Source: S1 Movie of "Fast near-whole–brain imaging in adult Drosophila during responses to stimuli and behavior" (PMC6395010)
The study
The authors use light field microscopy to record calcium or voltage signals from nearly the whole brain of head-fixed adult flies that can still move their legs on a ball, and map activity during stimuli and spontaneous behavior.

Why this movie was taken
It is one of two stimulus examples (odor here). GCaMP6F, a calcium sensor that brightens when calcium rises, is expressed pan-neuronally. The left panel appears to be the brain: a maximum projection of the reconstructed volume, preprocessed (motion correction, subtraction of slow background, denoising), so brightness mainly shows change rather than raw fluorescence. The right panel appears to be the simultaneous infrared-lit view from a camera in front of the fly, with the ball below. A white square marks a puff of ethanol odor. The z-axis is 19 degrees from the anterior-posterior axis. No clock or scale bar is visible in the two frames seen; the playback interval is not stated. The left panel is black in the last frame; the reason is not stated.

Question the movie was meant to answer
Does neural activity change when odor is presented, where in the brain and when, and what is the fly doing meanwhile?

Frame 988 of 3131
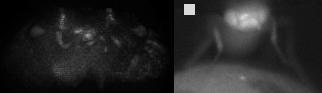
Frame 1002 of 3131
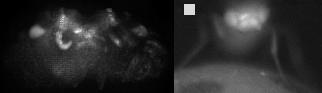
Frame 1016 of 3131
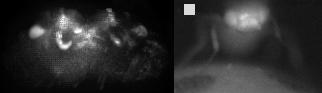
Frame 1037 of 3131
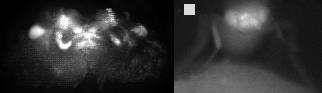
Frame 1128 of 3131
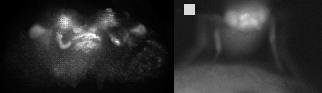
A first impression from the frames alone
Stacked midline arches form brightly only during the first odor response, and the lower one outlasts the upper. Seen: at 1037-1163 the midline turns from a compact focus into two curved, stacked bands. They peak after the loop and the bright lateral horn have begun to fall. By 1198 the upper band is nearly gone while a thin lower arch remains. At 1695-1789 and 2395-2504 the lobes and lateral horns respond again, but the midline mostly shows a focus with diffuse haze; only a faint lower band is hinted at 2414-2504. Known: some fan-shaped body inputs carry odor signals that decline over repeated trials (cited in the notes). Inference: a central-complex layer may report novelty or first encounter rather than odor presence, with two layers or neuropils leaving the response at different times. Alternatives are a simple threshold effect of the weaker later responses, walking during puff 1 but not at the onset of puffs 2 and 3, and slow background subtraction.

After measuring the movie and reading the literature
Fan-shaped body layers answer the first puff most
In one fly given three puffs of alcohol vapour, curved layers in the middle of the brain lit up strongly only at the first puff, but the whole smell pathway was also weaker afterwards, and the paper already plots one such layer.

The decisive tests cannot be run here: vapour was not measured, no new odor followed, and there is one fly with three puffs. The cause of the decline is therefore untested.

What is seen is real in its main part. Two stacked midline arches form strongly in one of three ethanol puffs, also in unsaturated frames. Their shape matches the paper's nested fan-shaped body layers; that identity is inferred from a projection. Arch contrast peaks at 78 (upper) and 60 (lower), against 11-18 and 17-25 later, with spontaneous maxima of 13-16. Both arches peak about 0.5 s after the loop and left lateral horn, though the right lateral horn peaks with them. The lower arch outlasting the upper is not established: raw decays agree within one or two sampled frames.

The whole odor pathway weakens. Lateral horn, column and loop fall to 0.28-0.39 of their first response, the upper arch to 0.16-0.27 and the lower to 0.16-0.36. At puff 3 the lower band is no more reduced than its neighbours, and a minimum baseline shrinks all differences.

Could the arches simply inherit weaker drive? I fitted a slow threshold filter to puff 1 from four inputs. For puff 3, lateral horn and column inputs predict both raw arches roughly right. For puff 2, eight of eight raw-arch models predict too much, by 1.7 to 2.3 times. Some extra loss at puff 2 is thus unexplained, but its partial recovery at puff 3 is odd for a simple novelty code. Walking alone fails: legs move in most of all three puffs and arch contrast stays low in walking without odor, though walking at onset is not matched.

Wider support is thin. In one other fly (S6, five puffs), central complex activity falls no faster than mushroom body or lateral horn (by eye). In S2, apparently the same fly under light, lower-band contrast rises at one of six flashes, the first, and the upper arch at none. Medulla responses in the same fly also decline (S15), so a first-stimulus excess is not special to these layers.

The paper already plots the core: S13C shows a fan-shaped body layer with a large late first response and small later ones, though the text read does not discuss it. The nearest other paper opened, PMC9360402, reports odor responses in several layers, decaying over trials in FB5AB only. I score this as a true but already plotted response, mostly inherited from weaker drive, with an unexplained, unreplicated extra dip at puff 2.

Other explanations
1. Layer-specific novelty/first-encounter signal (~15%). For: extra loss at puff 2 (8 of 8 raw models); by-eye dF/F rises in S13C ~0.43, 0.08, 0.13 against MB lobes S16B ~0.47, 0.16, 0.19; first-flash excess in S2. Against: partial recovery at puff 3; 1 fly; upper arch absent at the first flash; in the 1 other fly plotted (S6, 5 puffs) whole central complex falls no faster than MB or LH (by eye), though layers may be averaged out. In the same fly medulla responses also fall over flashes (S15), so first-stimulus decline is not special to these layers.
2. Short-term adaptation or weaker vapour acting through a steeper layer response (~part of best reading; not separable).
3. Walking as sole cause (~3%). Legs move in 100%, 83%, 88% of puffs 1-3; outside puffs arch contrast correlates with legs at -0.30 and -0.10, max 19. Against dismissal: puff 1 begins mid-walk while the fly pauses at 1669-1705 and 2317-2365; a walk-odor interaction is untested.
4. Display/preprocessing (~3% sole). Unsaturated pixels agree; the 15-30 s box subtraction shifts baselines, and ratios do depend on baseline.
5. Projection masking of weak arches by focus and haze (~20% contributes). S13C still shows small responses to puffs 2 and 3.
6. Other depths: the focus is probably another structure (ellipsoid body, S16C); arches match fan-shaped layers.

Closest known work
PMC6395010 (source, opened): S13C plots the first-puff dominance of a fan-shaped body layer, apparently same fly. Left as new: only the comparison of two bands and the extra puff-2 loss, neither replicated.
PMC9360402 (opened, passages; Fig 4 not viewed): nearest outside paper. Fan-shaped body inputs in several layers respond to vinegar; only FB5AB decays over trial blocks. Same: odor in several layers with line-specific decay. Differs: cell-type drivers, vinegar, blocks of trials rather than a drop at the second puff.
Not opened, abstract only: PMC7873105 (peripheral odor adaptation), PMC7793622 (airflow in ventral fan-shaped body), PMC10168698 (whole-brain walking).

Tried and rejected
Saturation as cause of the ratios (unsaturated pixels agree). Walking as sole cause. Pure inheritance for puff 2: came out against (8 of 8 raw models); my earlier reliance on the left-LH contrast model alone was too favourable. Loop-driven models overpredict most. Clear outlasting of the lower arch. Frame 3127 is black and excluded from tests in checks. Early script errors in checks. Searches for fan-shaped body odor habituation found only PMC9360402 as close; vapour depletion search gave nothing usable.

